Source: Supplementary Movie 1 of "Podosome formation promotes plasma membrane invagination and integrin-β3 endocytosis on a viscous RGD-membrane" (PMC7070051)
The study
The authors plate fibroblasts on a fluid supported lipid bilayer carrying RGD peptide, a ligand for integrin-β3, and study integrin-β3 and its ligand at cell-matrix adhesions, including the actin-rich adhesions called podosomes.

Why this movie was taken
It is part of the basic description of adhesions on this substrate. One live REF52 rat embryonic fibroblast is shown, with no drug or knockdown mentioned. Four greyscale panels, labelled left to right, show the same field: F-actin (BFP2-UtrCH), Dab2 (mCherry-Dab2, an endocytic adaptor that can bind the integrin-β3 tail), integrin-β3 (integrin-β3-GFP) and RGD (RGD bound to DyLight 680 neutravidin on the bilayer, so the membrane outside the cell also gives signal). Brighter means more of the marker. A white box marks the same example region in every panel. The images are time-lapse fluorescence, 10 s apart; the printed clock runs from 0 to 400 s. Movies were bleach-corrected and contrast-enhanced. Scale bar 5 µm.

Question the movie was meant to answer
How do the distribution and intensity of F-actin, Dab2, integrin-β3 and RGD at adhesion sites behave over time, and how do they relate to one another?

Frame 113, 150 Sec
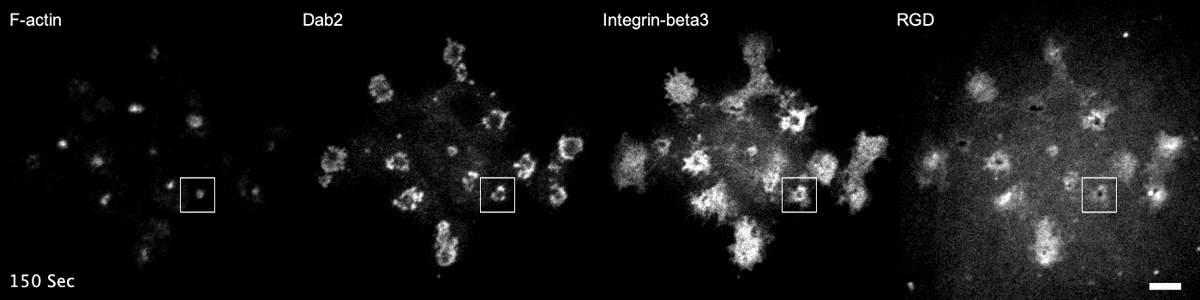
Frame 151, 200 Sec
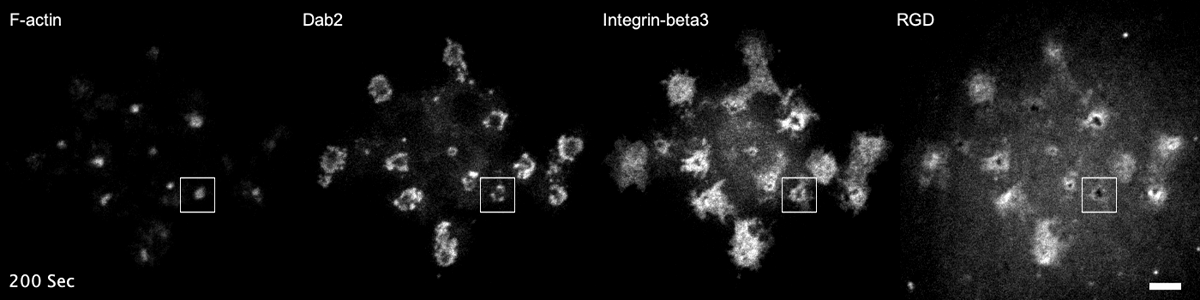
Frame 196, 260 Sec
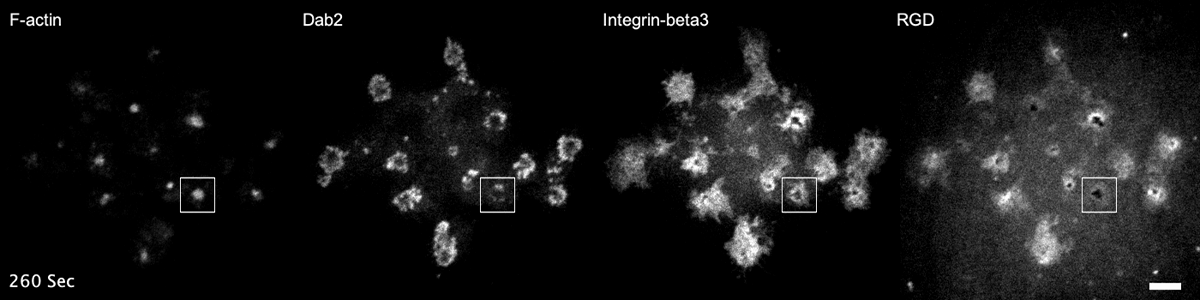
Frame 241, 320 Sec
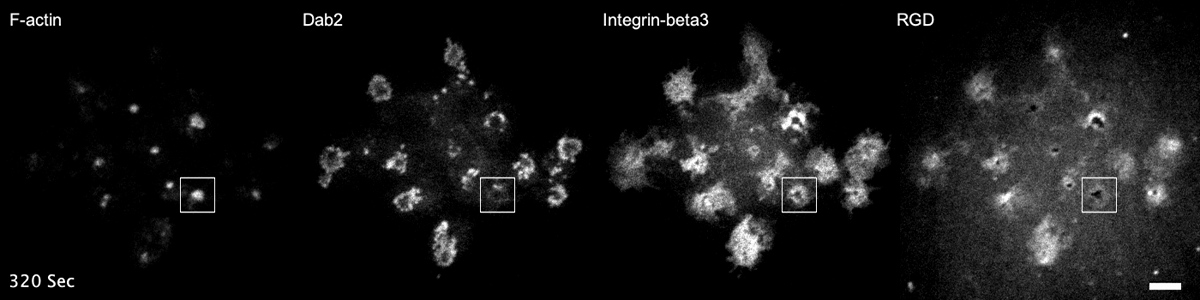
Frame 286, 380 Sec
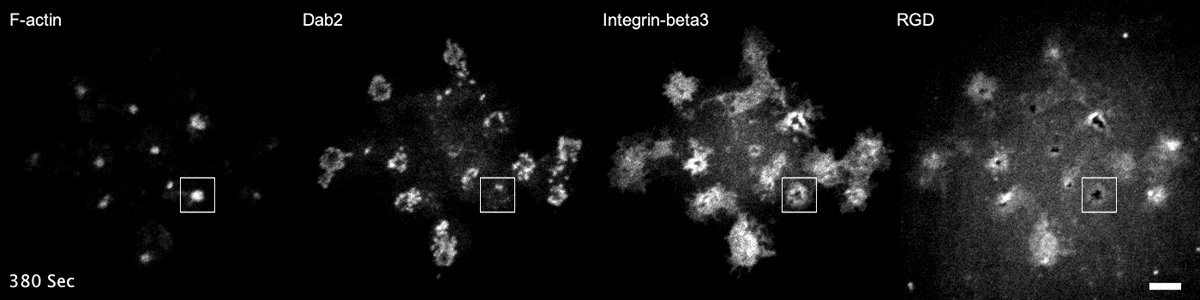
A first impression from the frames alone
The podosome-like ring keeps integrin-β3 but loses its RGD enrichment, so ring integrin may be largely ligand-free. Seen: at 0-100 s the boxed integrin-β3 cluster sits on RGD brighter than the bilayer. From about 150 s RGD first darkens under the actin core. The surrounding RGD then falls near bilayer level by about 250 s and stays there to 400 s. No bright RGD collar accumulates around the hole. Integrin-β3 dips near 200 s, then remains as a clear ring. Established: integrin-bound mobile ligand is enriched under the receptor, and ligand pushed aside on a fluid bilayer can diffuse away. Inference: exclusion under the core explains the central hole but not loss of enrichment under the ring, where integrin is still present. Ring receptors may have released their RGD, or receptor-ligand pairs may have been internalised and replaced by unliganded receptor. Integrin would then be held at the ring by actin or adaptors rather than by ligand.

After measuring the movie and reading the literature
Podosome ring keeps its ligand, only thinner
In the one boxed adhesion, the integrin ring around a growing actin core still sits on RGD clearly above the surrounding membrane; RGD per integrin falls modestly for an untested reason, and the movie does not show that the ring's integrins are largely ligand-free.

The tests that would settle this cannot be run here: no raw data, no stain for ligand-bound integrin, and no second movie with both integrin and RGD. One test came out partly against my first reading and is given below.

A fibroblast on a fluid membrane gathers RGD under its integrins. When actin grows through such a cluster, the cluster becomes a ring around a core. The first reader saw the boxed ring keep integrin while its RGD faded to bilayer level, and inferred ring receptors without ligand.

Half of the observation holds. A dark RGD hole opens under the core and deepens with actin, and integrin persists as a ring. But RGD 6-9 pixels from the core stays above bilayer throughout: excess 43 at the start, 33 at its lowest, 43 at the end, on a bilayer of about 65 with patch noise about 5. The patch became a broad, dim halo beside a black hole, which looks like complete loss. Late in the movie, 4 of 4 rings around detected holes in this cell are above local bilayer. Across three movies it is 5 of 6: the ring in Movie 3 nearly reaches bilayer. Two small rings in the main movie also had little RGD early on.

RGD per integrin does fall in the box, by about 20-30% raw. I first assigned most of this to actin exclusion, because fitting actin shrank the fall to 7-11%. Fitting the hole itself leaves 25-33%. The fall is therefore not explained. The box had the largest raw drop of ten sites, but an actin-poor neighbour drifted 17%, so one site in contrast-enhanced, differently bleach-corrected video cannot establish a change in receptor state. Upfolded membrane, which the paper shows at podosomes, could add integrin without RGD.

The source paper shows this box (Fig. 1a), plots integrin and RGD both falling (Figs. 1b, 4e), attributes core depletion to protrusion and ring loss to joint endocytosis, and draws remaining ring integrins with ligand. A study on RGD-DNA bilayers reported actin-linked depletion, only minor probe enrichment in rings, and integrin tension there, which needs bound ligand.

Seen: exclusion, a thinner ring that stays enriched in the box, and a modest ratio fall. Untested: its cause and whether RGD excess reports bound ligand. Largely ligand-free ring integrin is not supported here; a minority is possible.

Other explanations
1. Ring integrin LARGELY ligand-free. For: raw ratio drop; two small early rings with low RGD. Against: box ring about 50% above bilayer at its lowest, 4 of 4 late rings enriched. About 4%.
2. MINORITY (about 10-30%) of unliganded integrin added to the widening ring. For: summed integrin rises faster than RGD excess; hole-mask model. Against: other adhesions drift by similar amounts, including -17% raw in an actin-poor one. About 20%.
3. Upfolded plasma membrane at the ring (paper's Fig. 5c-d) adds integrin signal per pixel without RGD beneath. For: fits a ratio fall without ligand release. Not testable here. About 15% as the cause of the ratio fall.
4. Joint endocytosis of integrin and RGD. For: Figs. 1c and 4e, Movies 2-3. Against as sole cause: should not change the ratio or produce the hole. Likely contributes.
5. Bleach correction and display. Channels are corrected by different methods. Bilayer plane is steady (64-66), but most control ratios drift down somewhat. Could supply part of the fall.

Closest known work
PMC6800454 (opened at matching passages): podosomes on fluid RGD-DNA bilayers; core RGD depletion correlates with actin, rings bear integrin tension, and rings 'tended to show only minor enrichment' of probe. Same: exclusion, weakly enriched but ligand-engaged ring. Differs: DNA probes; no integrin-to-RGD time course in the passages read.
PMC7070051 (source, opened): same cell and site; both ring signals fall; no ratio.
PMC4846324 (abstract only): integrin-beta3 clusters on mobile RGD recruit Dab2 and clathrin.
Left as new: only a modest fall in background-subtracted RGD per integrin at one site, cause unknown.

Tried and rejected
My first reading, that actin exclusion explains most of the ratio fall, rested on F-actin as covariate. The hole-mask model contradicts it, so it is withdrawn. The F-actin coefficient is also positive at several adhesions, so it is not a general measure of exclusion. Earlier I gave the slope drift of other sites as about -21% to +24%; a check gives about -23% to +24%. Early windows of site (154,149) were discarded after a failed background fit. First script failed on an import.

